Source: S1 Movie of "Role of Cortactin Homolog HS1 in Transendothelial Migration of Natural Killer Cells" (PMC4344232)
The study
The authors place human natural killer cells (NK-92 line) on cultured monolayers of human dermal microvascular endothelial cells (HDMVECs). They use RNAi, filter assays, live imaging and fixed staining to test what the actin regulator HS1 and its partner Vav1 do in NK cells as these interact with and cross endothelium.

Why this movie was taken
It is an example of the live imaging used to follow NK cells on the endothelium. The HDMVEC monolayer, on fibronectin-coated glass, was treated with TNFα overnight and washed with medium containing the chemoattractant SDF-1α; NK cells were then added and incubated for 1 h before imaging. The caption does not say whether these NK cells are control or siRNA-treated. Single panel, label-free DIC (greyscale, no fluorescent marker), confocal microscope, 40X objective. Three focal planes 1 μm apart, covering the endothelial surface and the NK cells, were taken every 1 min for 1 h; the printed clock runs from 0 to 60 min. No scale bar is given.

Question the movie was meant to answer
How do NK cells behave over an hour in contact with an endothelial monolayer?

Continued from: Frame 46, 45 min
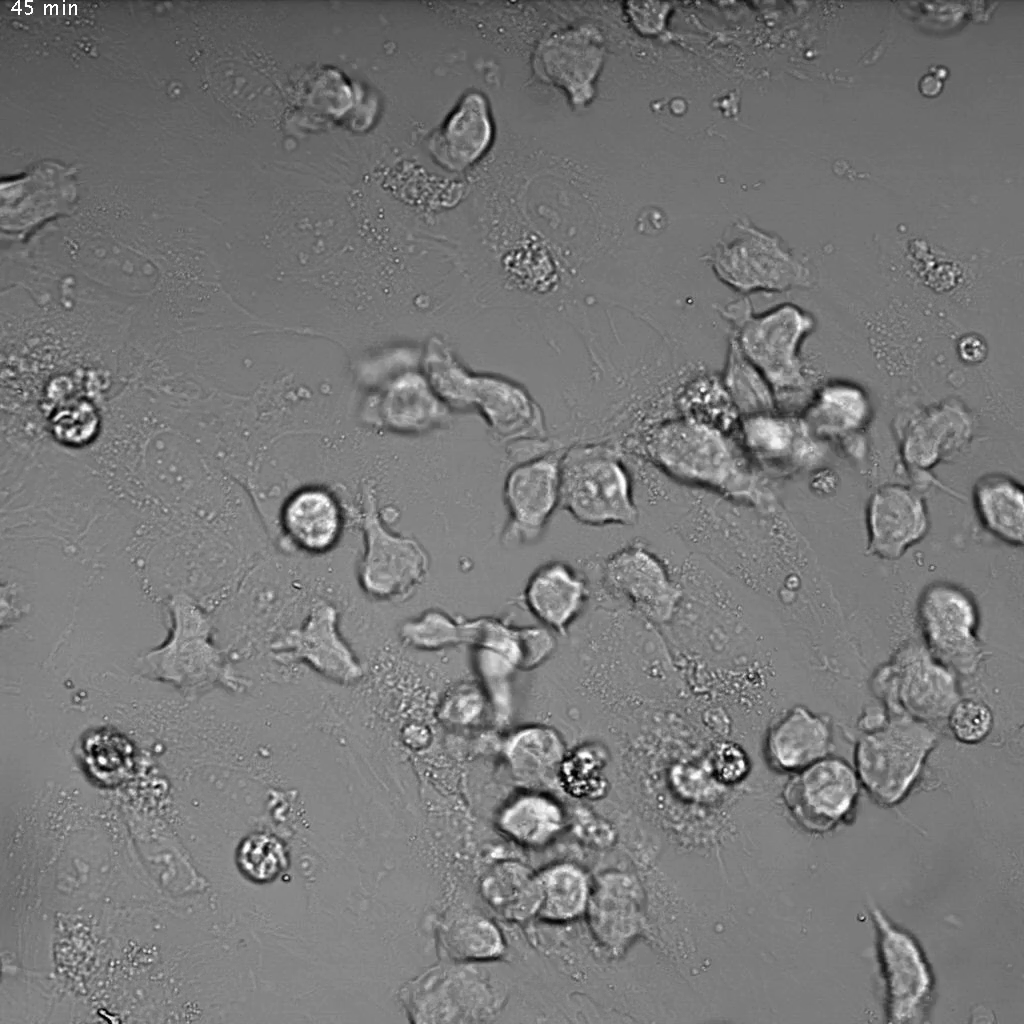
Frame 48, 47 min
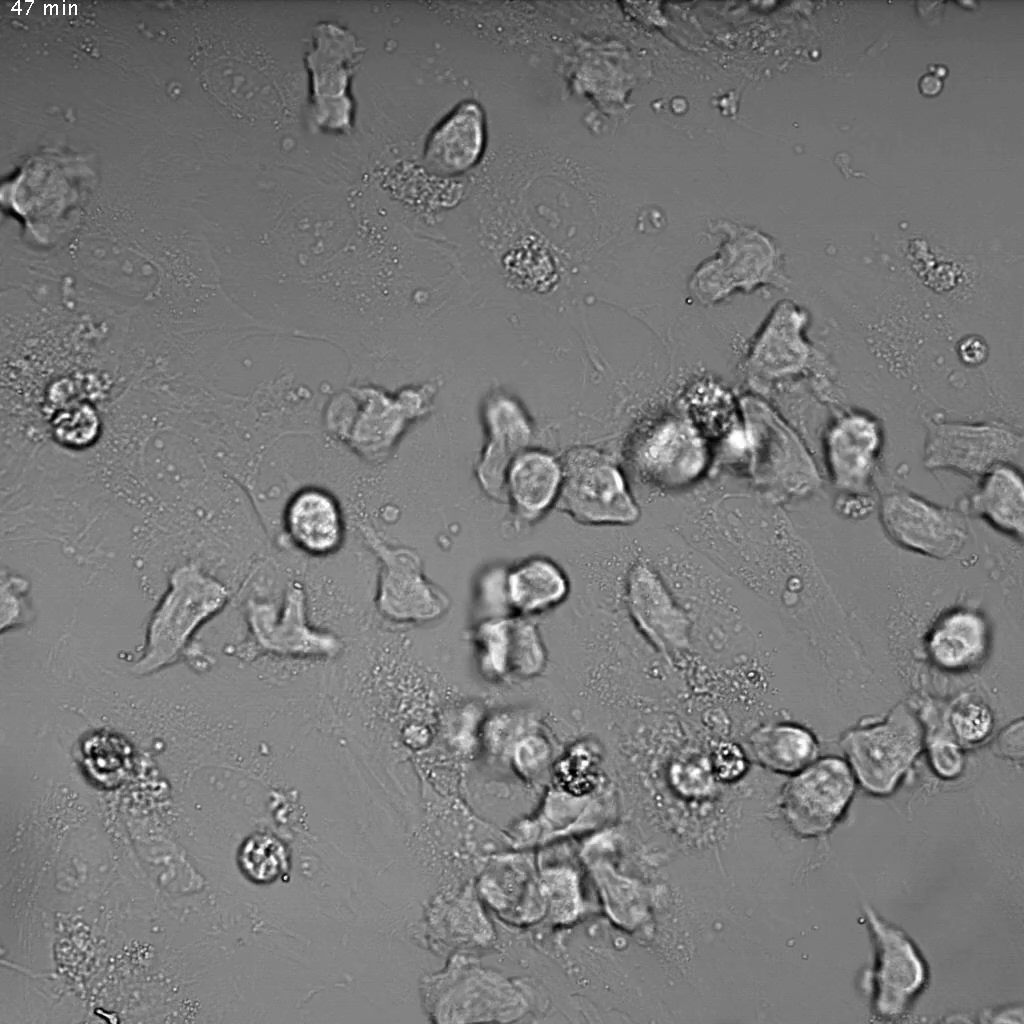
The NK cells keep exchanging height for spread area, and neighbours do so in opposite directions. Below the upper-right granular body, a broad cell draws in by 46 min and by 47 min is a tall, out-of-focus sphere, while the narrow cell beside the body widens into a thin sheet. In the lower-central cluster, a refractile cell flattens into a sheet with a taut edge against another granular body. Opposite local balances of cortical contraction and protrusion would explain this better than a shared signal.

The central cell narrows and lengthens along the fine line beside it. Because that line was present before the cell, it may be an endothelial border or fibre that guides the cell's shape, but the movie shows no pull.

The upper-middle mass resolves into only two cells, making the blurred part I suggested might be a third cell more probably a raised lobe. One spreads in place; the other crawls to the oval pair. On the left, one angular cell elongates while its former partner forms two arms, suggesting unresolved competition between fronts. No new entry through the endothelium is resolved.

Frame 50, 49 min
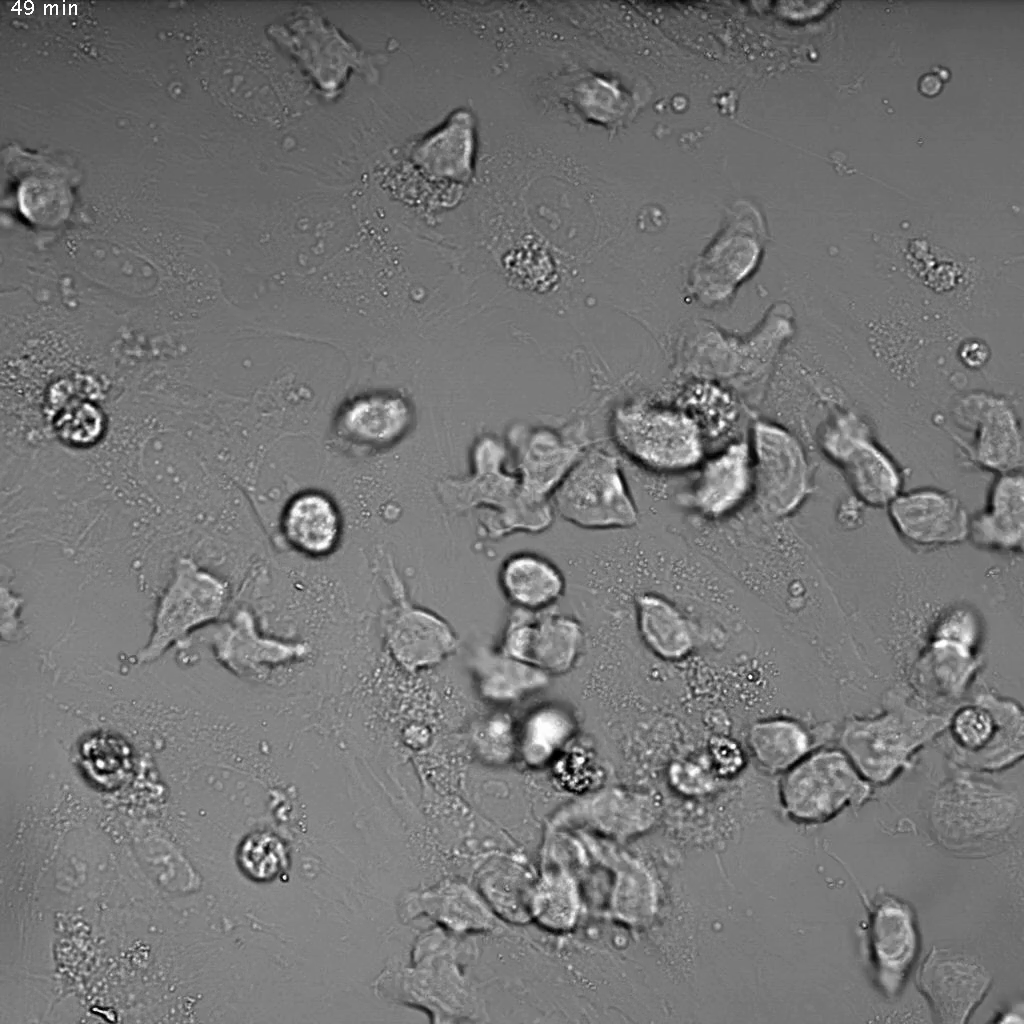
The NK cells keep remodelling their adhesion, and long-lasting postures give way too. One cell of the central oval pair loses its smooth outline by 49 min, as it and the newly arrived crawler form overlapping ragged sheets; the triangular partner stays put. Contact could have triggered this, though the cell may simply have been covered. To their left, the former spread visitor curls at 48 min and is a refractile oval a minute later, too fast to need new machinery.

Beside the lower-right group's round granular body, a small lobed cell flattens over two minutes into a broad, rimless disc with concentric folds. This is how cells probably lying under endothelium have looked here, so it may be sliding beneath, but no gap or raised knob marks an entry and thin spreading on top still fits. A neighbour spreads around the same granular body, perhaps wrapping or merely overlapping it; uptake is not shown.

On the left, the two-armed cell largely loses its upright arm and reaches its former partner, so one axis has apparently won. The lower-right tailed cell compacts, leaving a long strand that again shows slow rear release.

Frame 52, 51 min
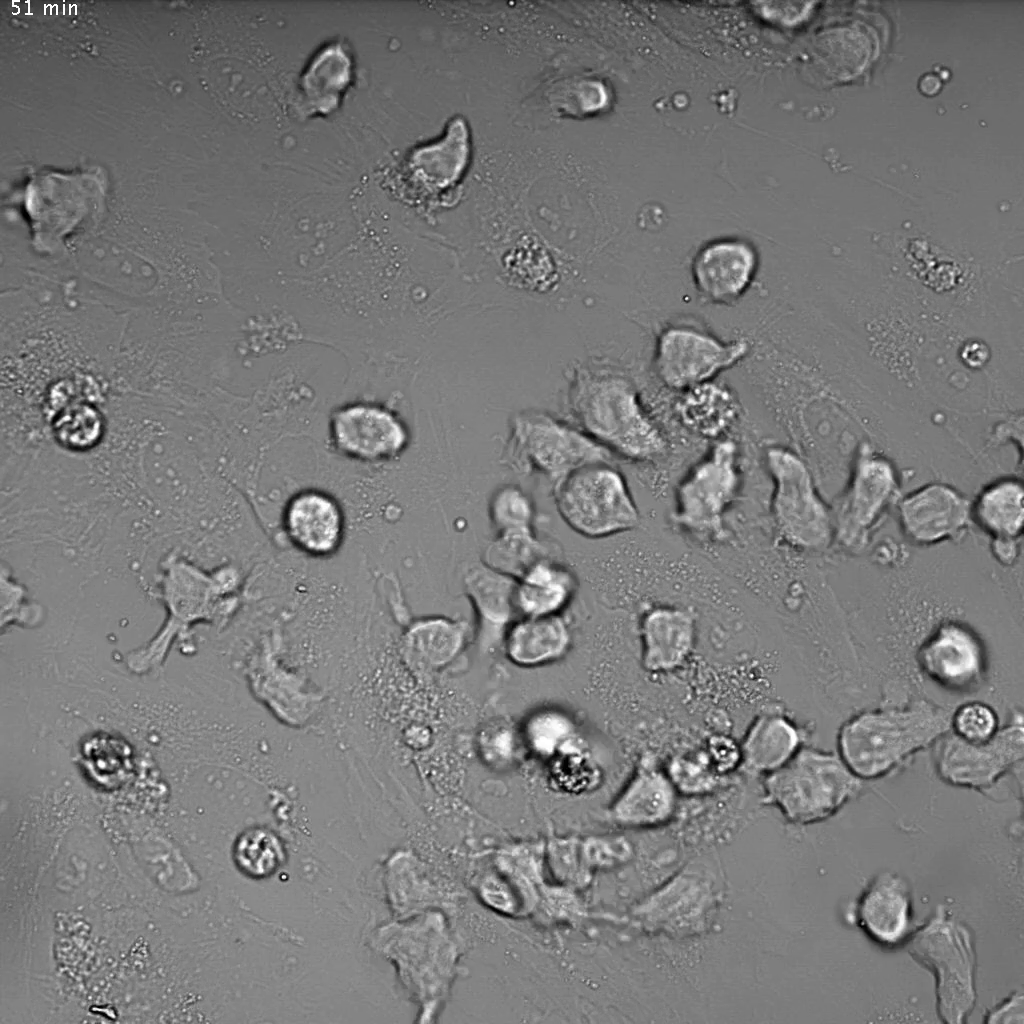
The NK cells again let go of short-lived contacts, and apparent wrapping comes undone. The cell around the lower-right granular body shifts to one side by 51 min, leaving the body exposed and intact, so overlap or brief adhesion fits better than uptake. The broad disc below becomes ragged near the field edge at 50 min and is then lost; it probably crawled out, whether above or beneath endothelium.

In the lower centre, the place of one long-flat, rimless oval changes quickly: its outline is broad and thin at 49 min, and a small, dark-rimmed, refractile body lies within it from 50 min. This is probably the same NK cell coming back up through the endothelium, though crowding leaves room for a neighbour having moved in.

In the centre, the oval cell regains its outline at 50 min, so it had probably been partly covered; the crawler then moves down onto a refractile neighbour. To the right, a crescent cell thins almost to invisibility at 50 min and regains a clear body a minute later. Above, another NK cell rounds completely, while the sheet on the granular body contracts into a tailed cell, probably through cortical tension. On the left, the former partners separate again, so the axis I thought had won did not hold.

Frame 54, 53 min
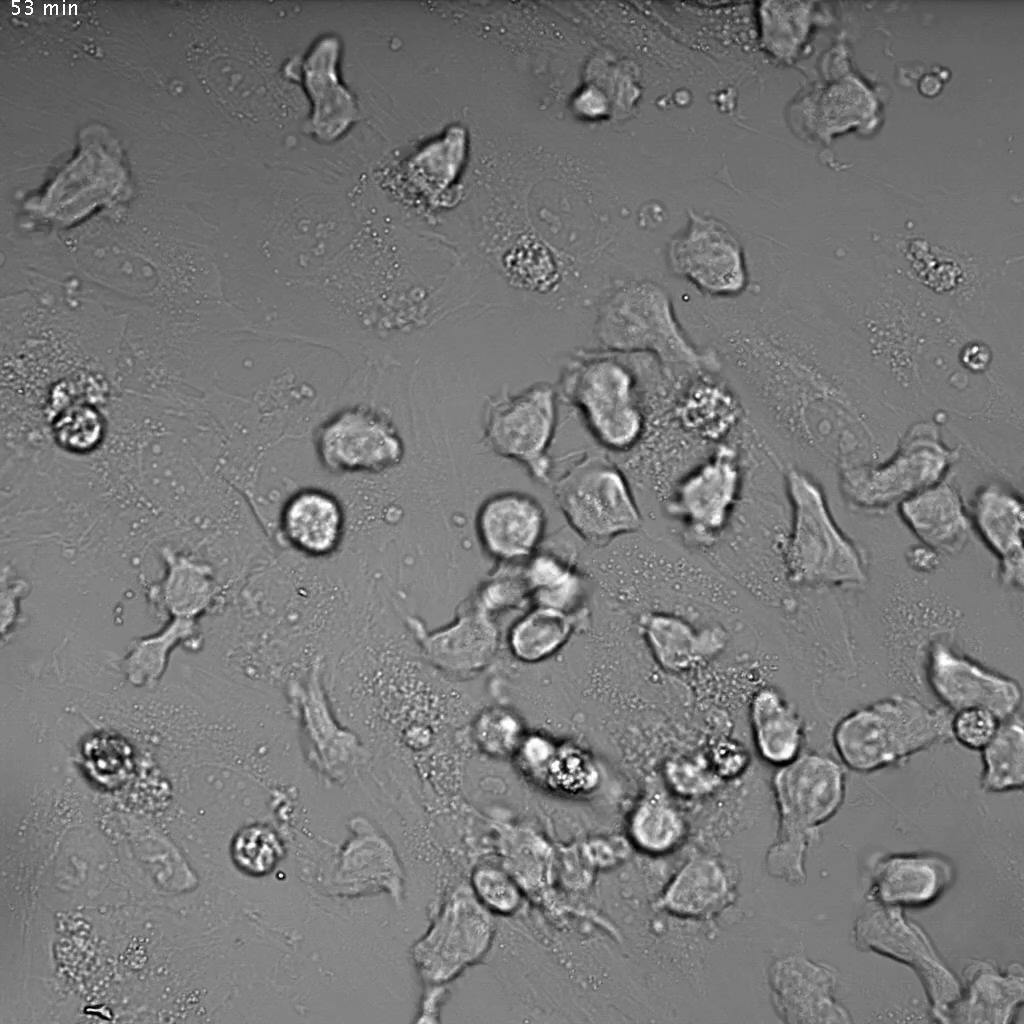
The NK cells come out of rounding by building new fronts, and the sites they choose show how freely polarity can be reset. Near the top, a cell draws in the thin veil on one side by 52 min and has a new sheet on the opposite side a minute later, with its bright, raised part now behind. A bright knob above a faint sheet could also mean a cell partly inserted under the endothelium. The tailed cell on the right-central granular body throws a broad sheet away from it while its rear stays beside it, again favouring transient adhesion. Local Arp2/3-driven protrusion with contraction elsewhere would explain both fronts.

The two most recently rounded cells on the right also flatten, whereas a triangular lower-central cell becomes a sphere, so shape changes remain unsynchronised. In the lower-right group, a broad cell compacts, then extends a lobe beyond its former edge, so this is probably a new protrusion rather than a retained tail. In the lower centre, the refractile body that appeared where the flat oval lay keeps its dark rim.

The faint disc at the upper-right edge regains bulk by 52 min and advances, so its thinness was reversible, whichever side of the endothelium it was on.

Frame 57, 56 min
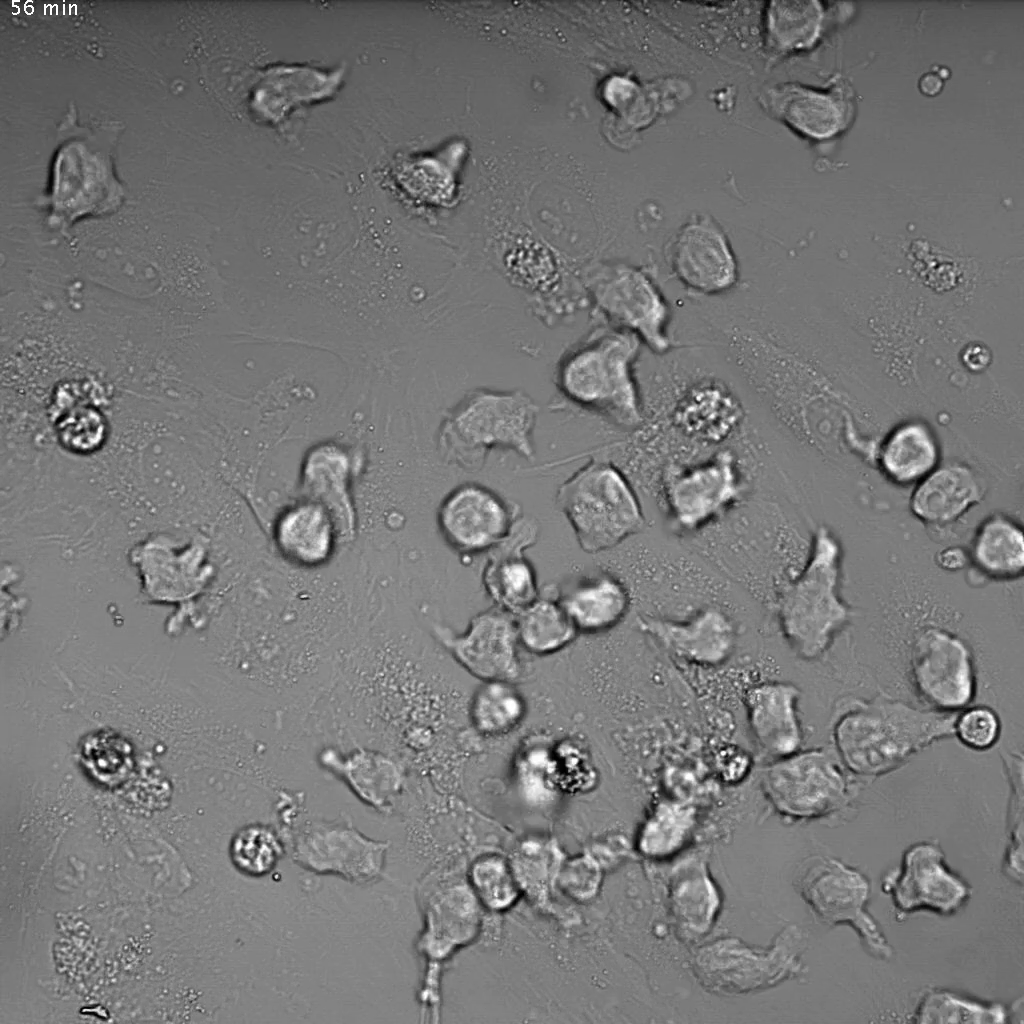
The NK cells keep exchanging stacked contacts for separate ones. The central pile, where one cell arches over its neighbours at 54 min, opens into three outlined, still-touching compact cells by 56 min, again supporting piling up. Beside the dark granular body below, a blurred mass grows taller instead, probably an NK cell climbing on it.

The right-central visitor leaves its granular body: the rear comes away by 55 min and trails the compacting cell as a short tail, confirming transient adhesion. Further right, the crescent cell turns ragged, then gathers into a refractile sphere with a thin strand left at its former end. Cortical contraction has probably outpaced release of that last adhesion.

Near the top, the cell with a bright knob keeps a faint, folded sheet beside it through 56 min. Its body may be partly under the endothelium with the knob still above, or it may simply be very thin.

At lower left, the arched cell thins, compacts by 55 min and spreads again a minute later. On the left, the forked cell draws in its narrow lobe, while another NK cell curls, then stretches against the long-rounded refractile cell, which does not move off. No completed crossing is resolved in this interval.

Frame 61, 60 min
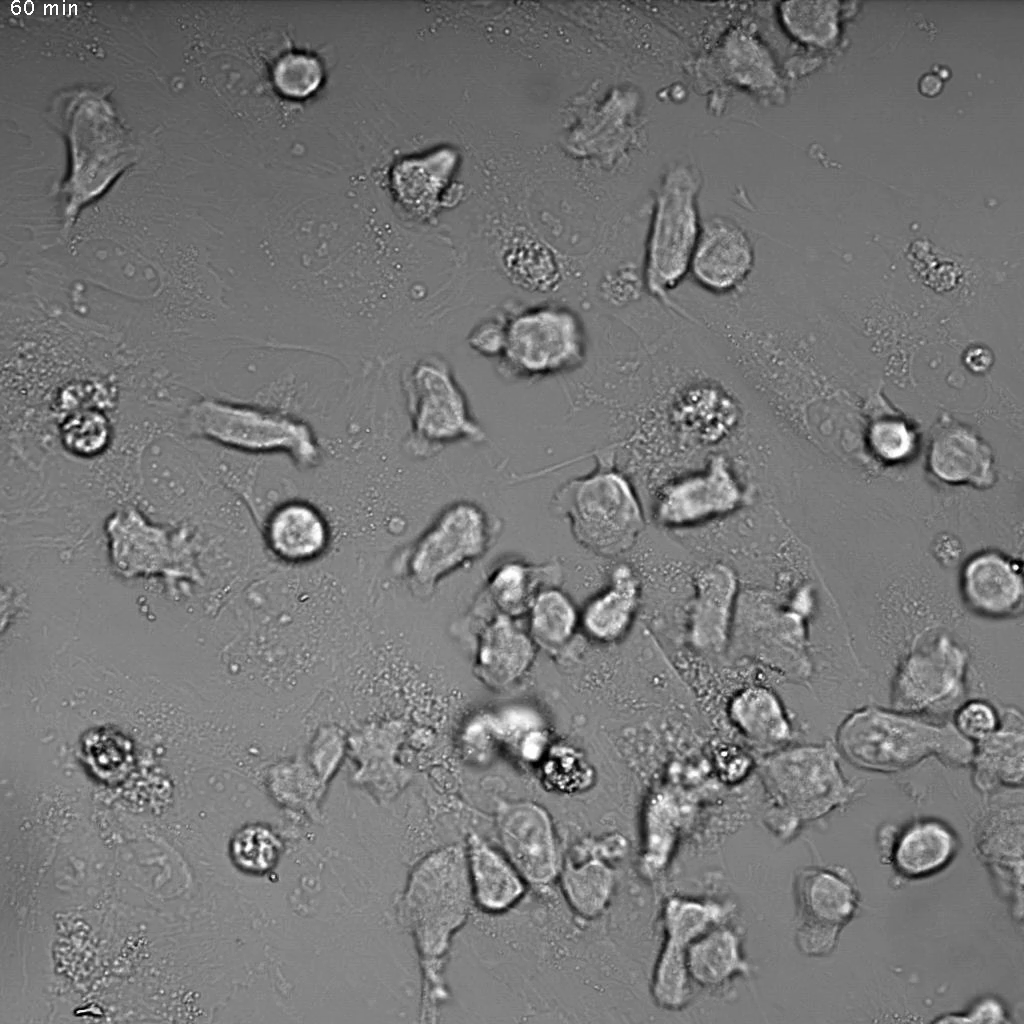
The NK cells finish the hour still switching between states, and one may be starting to cross. Right of the central cells, an elongated NK cell flattens from 58 min into a rimless, granular plate, nearly invisible by 60 min, with one bright, raised knob at its end. The lower-central cell looked the same early in the hour when it probably passed under the endothelium; here the recording ends before the outcome is known.

Near the top, a cell forks at 57 min, stretches out, then rounds into a refractile sphere between 59 and 60 min; the fine spikes around it are probably retraction fibres. The right-hand sphere flattens by 57 min and is round again by 59, so rounding can reverse twice within minutes. Below the central pile, a rounded NK cell joins the blurred mass by 58 min. The mass reshapes into a raised arch, still attached to the dark granular body, supporting climbing and piling up. On the left, a cell leaves the long-rounded sphere and elongates.

Overall, these NK cells crawl, probe, stack and release, and a few probably pass beneath endothelium and return, by shifting the balance of actin protrusion, contraction and adhesion. DIC alone does not show junctions or height directly, and HS1's contribution cannot be judged without a known control comparison.

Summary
NK cells crawl on TNFα-activated endothelium by coordinating front protrusion, adhesion and rear release, and a few probably pass beneath it. From other work, endothelial ICAM-1 and VCAM-1 bind leukocyte integrins, which SDF-1α signalling can activate; Vav1, Arp2/3 and HS1 support branched actin, and myosin retracts the rear. None of these molecules is visible here.

Compact, elongated and spread NK cells coexisted at 0 min. By 5 min several were crawling, one by about three cell diameters, while endothelial nuclei stayed nearly in place. Between about 3 and 11 min a compact lower-central cell turned into a flat, rimless oval, its last raised knob vanishing; between 5 and 8 min a rimless, ridged upper-middle cell did the reverse. From 8 min many cells rounded, paused and respread, often within a minute and out of step with neighbours. Long tails from 19 min showed slow rear release. NK cells gathered around granular, probably dying bodies around 22 min and most later left. Stacks formed and opened, notably at 37–45 and 54–56 min. At 60 min crawling, rounding and stacking continued, and one cell was again a faint plate with a raised knob.

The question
Over an hour, NK cells alternate between crawling, spreading, rounding and touching neighbours, while a few stay almost fixed. The movie answers this clearly for visible shape and movement: 0–5 min shows crawling, 8–14 min reversible rounding, 22–47 min gathering and dispersal around one granular body, and 60 min continued diversity.

It answers partly for crossing. One passage under the endothelium (3–11 min) and one return (5–8 min) are probable, because the dark DIC rim disappears or reappears with a raised knob and folds; in other work T cells on top of endothelium show that rim and those beneath flatten and slow (PMC5810271). The study's second movie also shows an NK cell lose its rim and become a folded, thin sheet. Several shorter thinning episodes (32, 39, 49 min) remain ambiguous, and regaining bulk does not settle them, since a returning cell also does so. With unknown siRNA treatment and no comparison, the movie cannot assign any behaviour to HS1 or Vav1.

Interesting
1. Passage seems to run both ways: one cell goes under, another comes up (by 8 min), and a long-flat oval is probably replaced by its own compact body at 50 min. Confidence is moderate for the first two, low for the third. Labelled junctions, NK membrane dye and confocal z-stacks would show which side each cell is on.

2. NK cells repeatedly visit granular, probably dying bodies and leave them intact (22–47 min), although one stays on a body near the top from about 47 min to the end. Debris might attract or simply hold cells. Confidence is high for the visits, low for attraction. Tracking approach angles against randomised body positions, with death and NK labels, would test this.

3. Rounding has two forms. Many NK cells round and respread within a minute, sometimes reversing direction; one on the left stays round nearly in place all hour, though neighbours jostle it. A fine line beside it does not clearly follow its movements, so it may be an endothelial border rather than a tether. Confidence is high for the shapes, low for the causes. Actin and myosin reporters with acute myosin or Arp2/3 inhibition would test whether cortical contraction resets polarity.

